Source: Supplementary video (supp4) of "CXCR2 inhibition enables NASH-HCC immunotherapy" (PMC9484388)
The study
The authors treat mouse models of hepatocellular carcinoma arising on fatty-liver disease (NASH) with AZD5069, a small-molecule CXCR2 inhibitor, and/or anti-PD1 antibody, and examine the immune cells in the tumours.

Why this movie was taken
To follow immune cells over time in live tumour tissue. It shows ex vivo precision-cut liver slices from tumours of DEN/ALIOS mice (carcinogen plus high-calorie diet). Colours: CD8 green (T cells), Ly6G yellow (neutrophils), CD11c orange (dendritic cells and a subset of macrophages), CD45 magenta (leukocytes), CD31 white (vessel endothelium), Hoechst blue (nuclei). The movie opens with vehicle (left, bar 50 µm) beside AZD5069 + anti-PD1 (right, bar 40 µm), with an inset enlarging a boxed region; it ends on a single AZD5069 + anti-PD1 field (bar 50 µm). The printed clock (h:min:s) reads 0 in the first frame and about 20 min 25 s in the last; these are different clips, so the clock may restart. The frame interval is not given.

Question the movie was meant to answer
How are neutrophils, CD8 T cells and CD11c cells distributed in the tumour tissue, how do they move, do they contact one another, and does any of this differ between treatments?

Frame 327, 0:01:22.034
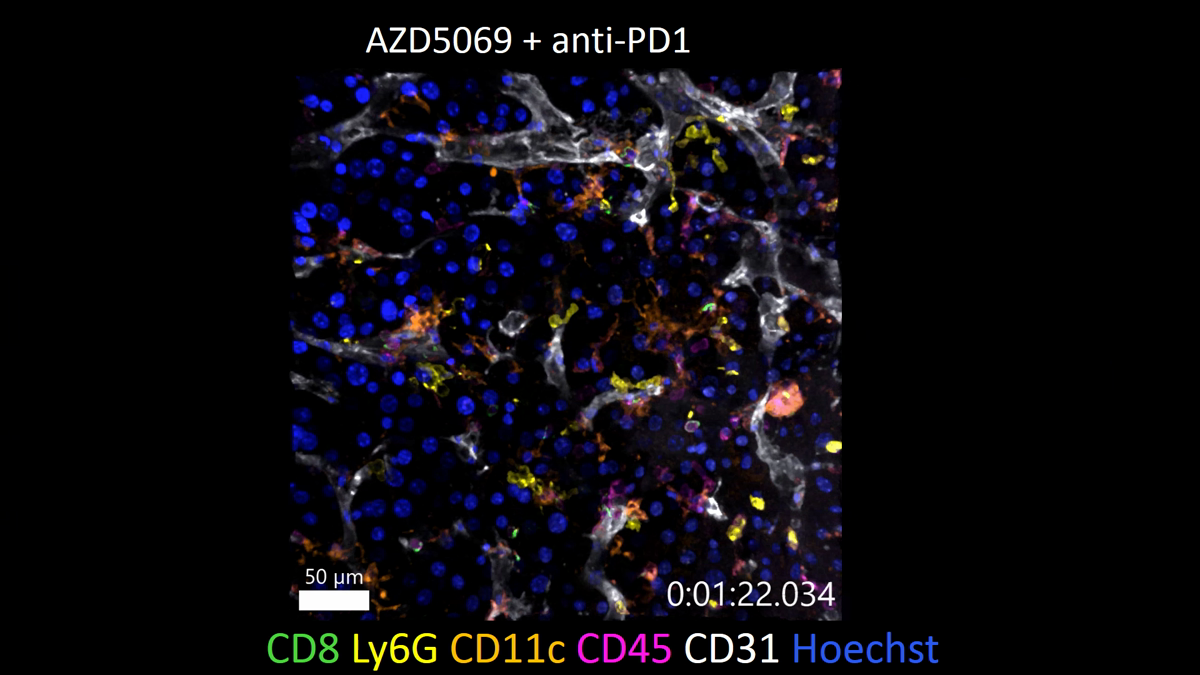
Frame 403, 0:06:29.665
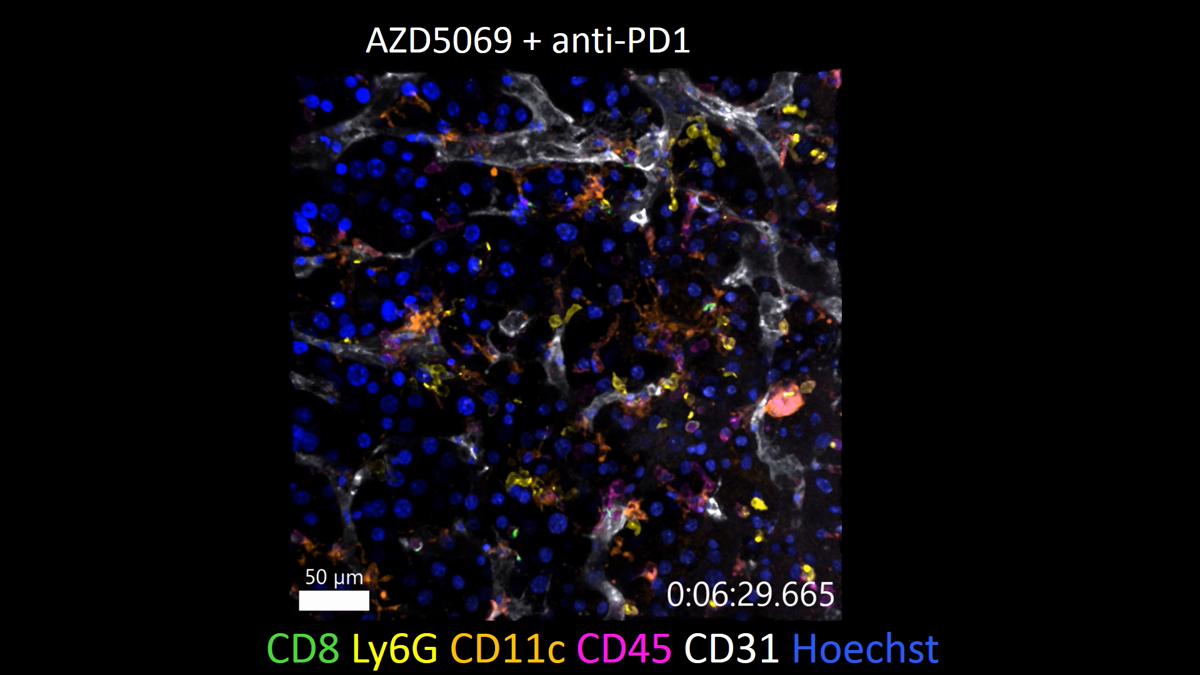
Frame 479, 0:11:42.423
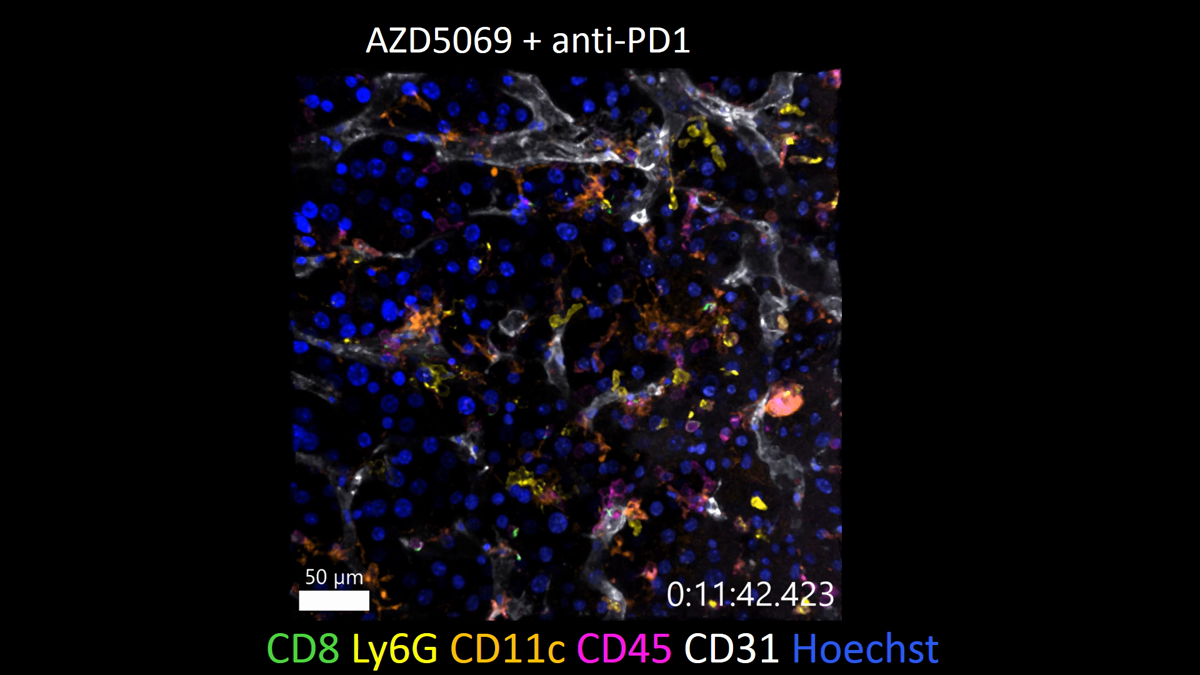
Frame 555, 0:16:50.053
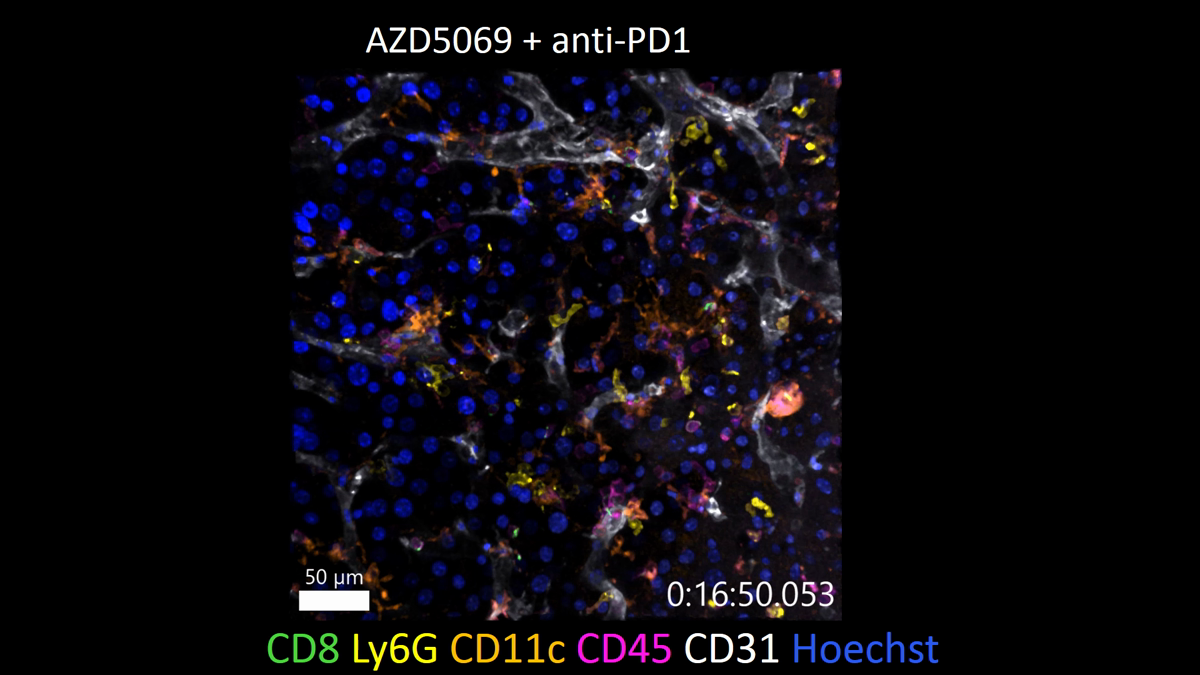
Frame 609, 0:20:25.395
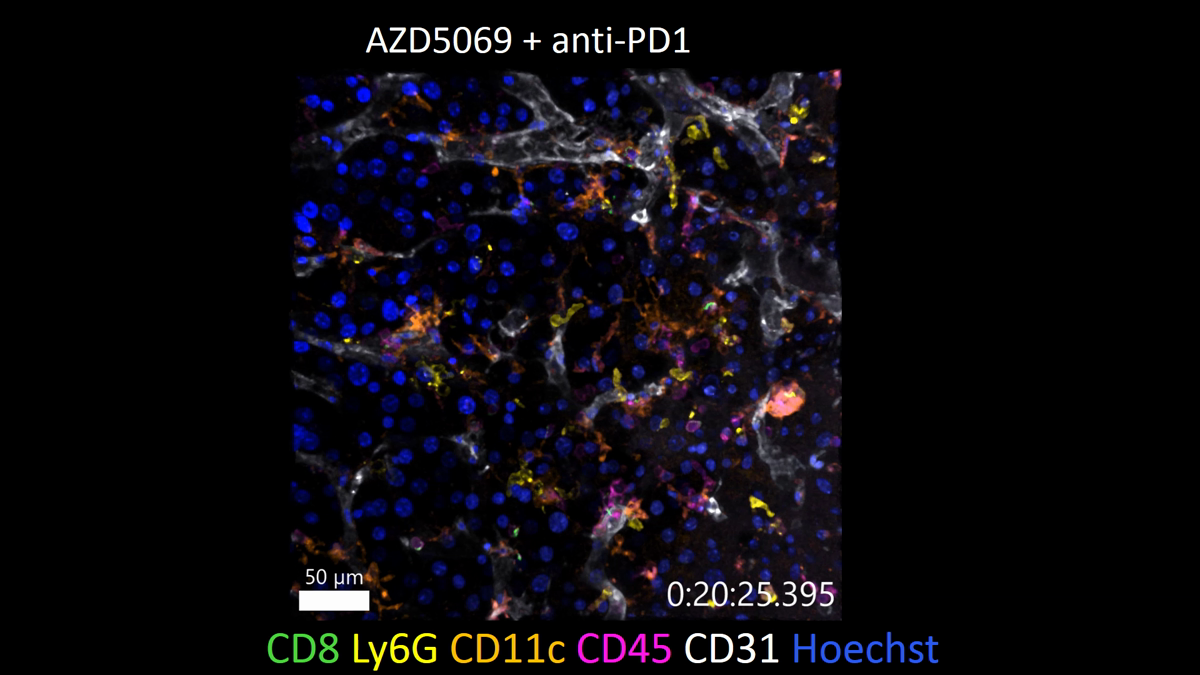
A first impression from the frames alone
A dim Ly6G cell emerges at the flank of a giant CD11c/CD45 body, rounds up beside it, then merges back, while a bright Ly6G bar stays within its outline. Frames: from about 3 to 4 min a small Ly6G patch grows at the upper flank. By 6:24 it is a rounded, dim cell largely outside the body. By 8:42 to 9:54 it overlaps the body again, and by 11:42 only a rim is left. Patches return later. A separate bright Ly6G bar stays within the body's outline throughout and changes angle. Knowledge: macrophages engulf neutrophils, which normally goes one way, whereas in emperipolesis intact neutrophils enter and leave a large host cell, classically a megakaryocyte. Inference: the out-and-back path fits a neutrophil visiting, or passing through, a large host cell better than one completed engulfment. The body shows no clear Hoechst nucleus, so it could instead be a dying cell that takes up antibody, with a neutrophil moving over or under it.

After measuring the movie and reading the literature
Neutrophil perhaps held by one end, front roaming
In one event in a live slice of mouse liver tumour, what was read as a neutrophil leaving and re-entering a giant immune-marker-positive body may instead be one neutrophil whose bright end stays put over or on that body for 20 minutes while its dim end reaches out and pulls back; the movie has no depth information to settle it.

This is one event at one body, without depth. Whether the neutrophil is inside, above or below the body, and whether the two Ly6G parts are joined, cannot be tested in this movie.

The flank cell itself is real. Sampled every 16 s or so, it appears at frame 349, reaches about 71 µm² at 5:41 lying clear of the body's edge, shrinks to under 10 µm² near 12 min, is undetected around 16-18 min and returns. Drift is half a pixel or less. A patch is already at the lower-right flank when the clip opens, so the event does not begin at 3 min.

The first reader treated the bright bar as a separate object. One end of it hardly moves (0.5-0.8 µm SD) while the other swings through some 90 degrees. Its direction follows that of the dim patch: rank correlation 0.73 at once and 0.91 with a lag of 60-100 s, surrogate p 0.005 and 0.01, and eight other Ly6G spots do less well. The simplest account is one neutrophil held at its bright end while the dim part reaches out and retracts; then it never left and came back. I give this about 50%.

Several results count against it. Restricting to large patches removes significance (p 0.15 and 0.30). Only 3 of 4 epochs show the coupling, and the lag was chosen afterwards. A gap of about 4 µm usually separates the parts; they touch in 6 of 70 or 22 of 73 time points, depending on the mask. Of two free neutrophils, one crawls with its bright cap behind (23 of 23 steps) and the other gave the opposite (6 of 6), so the bright end cannot simply be called a rear. A second neutrophil crawling around the body remains a strong rival, about one in three.

Emperipolesis and engulfment lack their essential evidence, enclosure, but are not excluded. The body's uniform saturated label, unclear nucleus and near-immobility also fit a dying or autofluorescent cell.

The paper does not describe the event. It scores contact as distance under 15 µm and plots high neutrophil-CD11c contact in both groups. Neutrophils held by the uropod at vessel walls are known, as is neutrophil transit through megakaryocytes. What would be new is only the setting. The raw z-stack would show whether bar and patch are one cell and whether either is enclosed.

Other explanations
A. A separate live neutrophil crawling over, under or around the body, the bar being a second cell or remnant (about 33%). For: the gap, no coupling in the last return, loss of significance at the 15 µm² cut, 30 µm stack. Against: coupling with the looser size cuts (p about 0.005-0.01).

B. Emperipolesis, neutrophil passing through the body (about 8%). For: neutrophils cross megakaryocytes, some within minutes, and exit intact. Against: entry is never seen, only overlap; the bright part never leaves; no CD41. Not excluded.

C. Engulfment in progress, gripping one end while the rest pulls away (about 7%; overlaps with the best reading). Against: bar area shows no trend over 20 min (rho -0.05, p 0.61; 20.1 to 20.8 µm²), though it dips to 12-15 µm² at about 650-850 s; no cup resolved.

D. Bleed-through as the source of the flank cell (about 2%). Against: own outline, clear of the body at frame 391, changes shape. The BODY itself may still be a dying, antibody-filled or autofluorescent cell: uniform saturated label, no clear nucleus, little movement; no death dye.

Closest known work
Nearest: PMC10431918 (opened). Extravasating neutrophils advance while the uropod stays trapped at the vessel wall and elongates; CD31 signalling frees it; cites Hyun 2012 (not opened). Same: one end held, the other mobile. Left as new: a held end at a CD11c/CD45 body in a tumour slice, once, depth unresolved, beside a CD31 vessel.

PMC13694715 (opened): without GPR84 uropods exceed 50 µm and about 80% need over 30 min to detach; wild type about 12 min. Same kind of retention, at venules.

PMC6494422 (opened): neutrophils enter and leave megakaryocytes, in minutes to over an hour. Closest to the first reader's reading; here entry, enclosure and host identity are not shown.

PMC11816126 (opened): review of neutrophil engulfment, emperipolesis and mast-cell trapping; no matching tumour-slice event in the passages read.

PMC8302578 (opened): no passage on uropod or tethering.

PMC6746390 (abstract only): neutrophil-macrophage tethering during spore transfer in zebrafish.

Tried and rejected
Drift and repeated frames: drift 0.5 px or less, repeats dropped. Bleed-through as source of the flank cell: rejected. Chance coupling: tests disagree by size cut: significant at 3 and 8 µm² (p about 0.003-0.01), not at 15 µm² (p 0.15-0.30); zero-lag shift about 0.03 and increments 0.11. Continuous Ly6G bridge: not found at most time points. Signal loss under the bar as proof of enclosure: none seen. 'Bright cap is the rear' as a general rule: rejected, 1 of 2 free neutrophils. The first free-cell track shrank to a sliver for part of its length and was redone with a size filter. Searches for neutrophils anchored to macrophages, emperipolesis in vivo, mast-cell trapping and neutrophil contacts in liver cancer found no identical case.

